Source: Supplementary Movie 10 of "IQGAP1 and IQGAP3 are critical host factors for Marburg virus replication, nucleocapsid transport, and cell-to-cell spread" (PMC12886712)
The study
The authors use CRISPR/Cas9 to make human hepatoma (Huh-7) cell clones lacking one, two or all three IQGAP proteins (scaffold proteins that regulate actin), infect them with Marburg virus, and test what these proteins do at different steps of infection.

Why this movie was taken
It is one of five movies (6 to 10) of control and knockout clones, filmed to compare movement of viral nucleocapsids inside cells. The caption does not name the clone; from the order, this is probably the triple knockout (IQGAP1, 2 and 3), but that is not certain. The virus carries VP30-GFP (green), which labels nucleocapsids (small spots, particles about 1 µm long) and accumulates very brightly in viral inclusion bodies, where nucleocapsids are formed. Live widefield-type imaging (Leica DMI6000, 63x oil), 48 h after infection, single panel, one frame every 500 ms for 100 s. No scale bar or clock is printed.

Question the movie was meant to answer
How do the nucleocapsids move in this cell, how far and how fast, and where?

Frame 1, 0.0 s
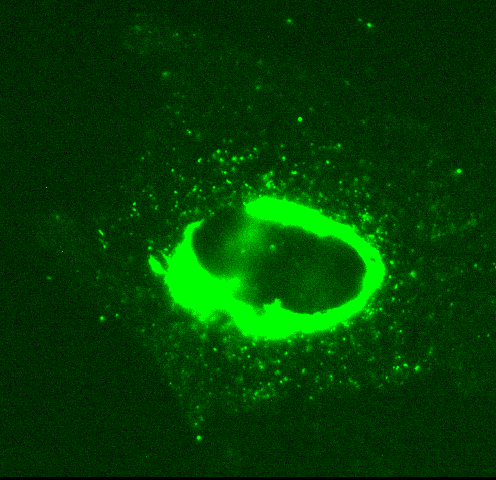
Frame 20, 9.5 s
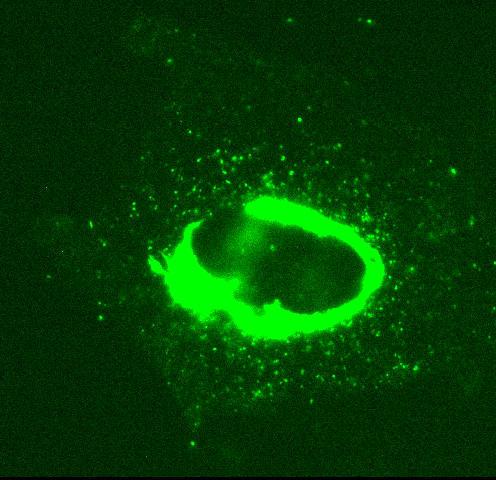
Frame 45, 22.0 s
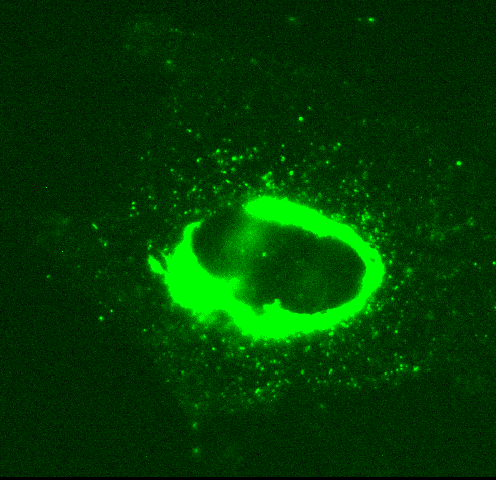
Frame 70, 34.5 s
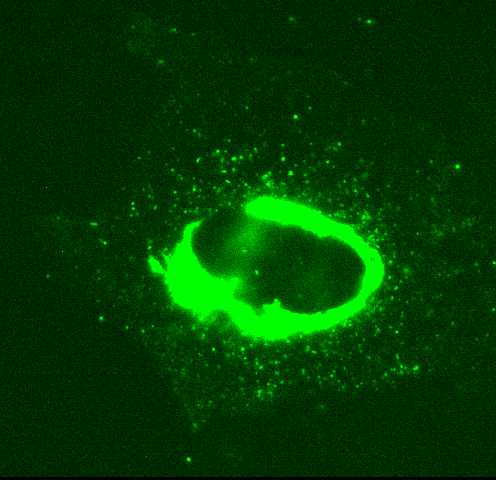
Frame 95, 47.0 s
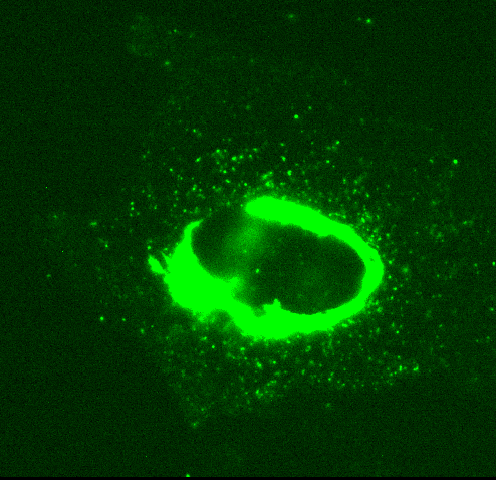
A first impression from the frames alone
Run speed looks normal, but few particles run and their range is short. Seen: most particles jitter for 100 s, while a few move in bursts of one to four rod lengths at very roughly 0.1-0.6 µm/s. The earlier automatic tracking gave about 1% directed tracks here against about 1.5-5.5% in the other four cells, and no track here spanned seven rods. Known: published nucleocapsid speeds are similar to those seen here. Inference: if this is the triple knockout, IQGAPs may affect how often transport starts and how long or straight it stays, and not the motor force itself. One cell, crowding and a very bright inclusion could also produce this difference.

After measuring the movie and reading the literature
Virus cores rarely travel far in one knockout cell
In one filmed cell that lacks all three IQGAP scaffold proteins, only 1 of 908 tracked Marburg virus cores travelled more than 5 µm (116 of 2380 in the control movie), and the 18 runs found were too few and too close to random jitter to say whether running speed is normal.

Untested or failed first: normal run speed is not established, the cause was not tested, and starting a run was not separated from keeping it going.

Marburg virus nucleocapsids mostly jitter; a minority are carried far by actin. The first reader saw few and short runs in Movie 10, at ordinary speed. The movie is the IQGAPall KO cell of Fig. 4A. My tracker found 1 of 908 tracks with net displacement above 5 µm, against 116/2380, 75/2021, 41/811 and 26/2100 in Movies 6-9. The paper prints 3, 110, 63, 39 and 26. The short range is real and already published.

The median 20-s jitter equals control (0.074 and 0.078 µm²) but the mean falls from 1.72 to 0.26: the running tail is lost in this cell. Direction is not remembered over 4 s here and is in 4 of 4 other movies. Added noise, lower contrast, other thresholds and linking, matched crops and half-movies did not change this. The loss is graded: Movie 9, the double knockout, has 5.9% runners against 3.0% here and 14-21% in Movies 6-8. Movie 8, an IQGAP3 knockout, ran like control although its clone mean in Fig. 4B is low, so a single cell may not represent its clone.

Speed is where the reading weakens. The 18 runs of Movie 10 had a median of 0.23 µm/s against 0.19-0.21, without a significant difference. But shuffled steps gave 17 runs, the criterion imposes a minimum speed, the confidence limits are wide (0.87-1.47), and among runs of 2-5 µm Movie 10 appeared 1.26-1.49 times faster. Bursts at the 5-s scale were no more frequent than after shuffling. Only three translocations are clean by eye, at 0.16-0.26 µm/s. An intact motor force is inference.

The nearest known result is a Marburg NP mutant that recruits less IQGAP1: speed unchanged (304 and 313 nm/s), trajectories halved. Actin tails still form in the triple knockout, according to the source, which fits reduced initiation or persistence. Low viral RNA synthesis, clonal effects and cell variation remain as rivals.

Verdict: rarity and short range confirmed in 1 cell and plotted in Fig. 4; speed-sparing is a plausible, unproven new case of a known kind. Separating run speed, frequency and duration in the authors' 14 or more cells per clone, with rescue, would test it.

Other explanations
1. Detection loss from the noisier movie (background noise 9.7 against 5.1 grey levels). Tested and rejected: M6 with added noise still 18.5% runners, and with contrast cut to 0.6 16.7%; M8 with noise 16.6%; M10 at 4, 6, 8 sigma 3-4%. <5%.
2. Linking or field effects. Tested and rejected: other link radius or no motion prediction gave M10 16/588 and 21/586 against M6 287/1689 and 334/1711; matched crops keep the contrast. <5%.
3. One unusual cell, infection stage or inclusion size. Fig. 4B places triple-knockout cells at about 0-1.2% and control at 1-3%, so this cell is ordinary for its clone. Excluded area is 9.3% of the field in M6 and M10 alike, but M6 includes neighbours' inclusions, so this is weak. 15%.
4. Fewer transport-competent nucleocapsids because viral RNA synthesis is 9% of control (Table 3): indirect effect. Untested here. 25%.
5. Clonal CRISPR effect not due to IQGAP. The text I searched describes back-transfection for actin and filopodia, and I found no transport rescue in the passages read. 15%.
6. Speed truly changed (perhaps faster or selected for fast runs), hidden or created by the run criterion. Not excluded. 60% that equality does not hold or is unprovable.

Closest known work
PMC4199773 (passages opened), nearest: MARV NP PSAP mutant, less Tsg101 binding and IQGAP1 recruitment; speed unchanged (304±99, n=34, and 313±116 nm/s, n=39) and trajectories shorter (16.2 to 7.9 µm, n=50 each), in Huh-7. Same: virus, cell type, speed-sparing, range-shortening pattern. Different: viral mutation, not IQGAP knockout. Left as new: only whether IQGAP knockout itself spares speed, which this movie does not settle.
PMC7407605 (passages opened): Ebola nucleocapsid-like structures; Arp3, Wave1 or Rac1 depletion reduces straight long tracks; IQGAP1 named as candidate.
PMC12886712 (source, opened): displacement reduction in IQGAP knockouts.
PMC6923871, PMC12607913: abstract openings only.

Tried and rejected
Permissive 5-s run detector: 27.6% of M10 tracks, but 33.3% after shuffling, so bursts at that scale are not distinguishable from jitter. Stricter 10-s detectors: M10 23 runs against 21.3 null, or 11 against 5.7 at the strictest; the ranking of M10 as lowest held. Noise, threshold, linking, crop, half-movie and drift explanations rejected. Speed equality: no difference unmatched, but a 1.26-1.49-fold difference when length-matched, so the claim of normal speed was dropped.

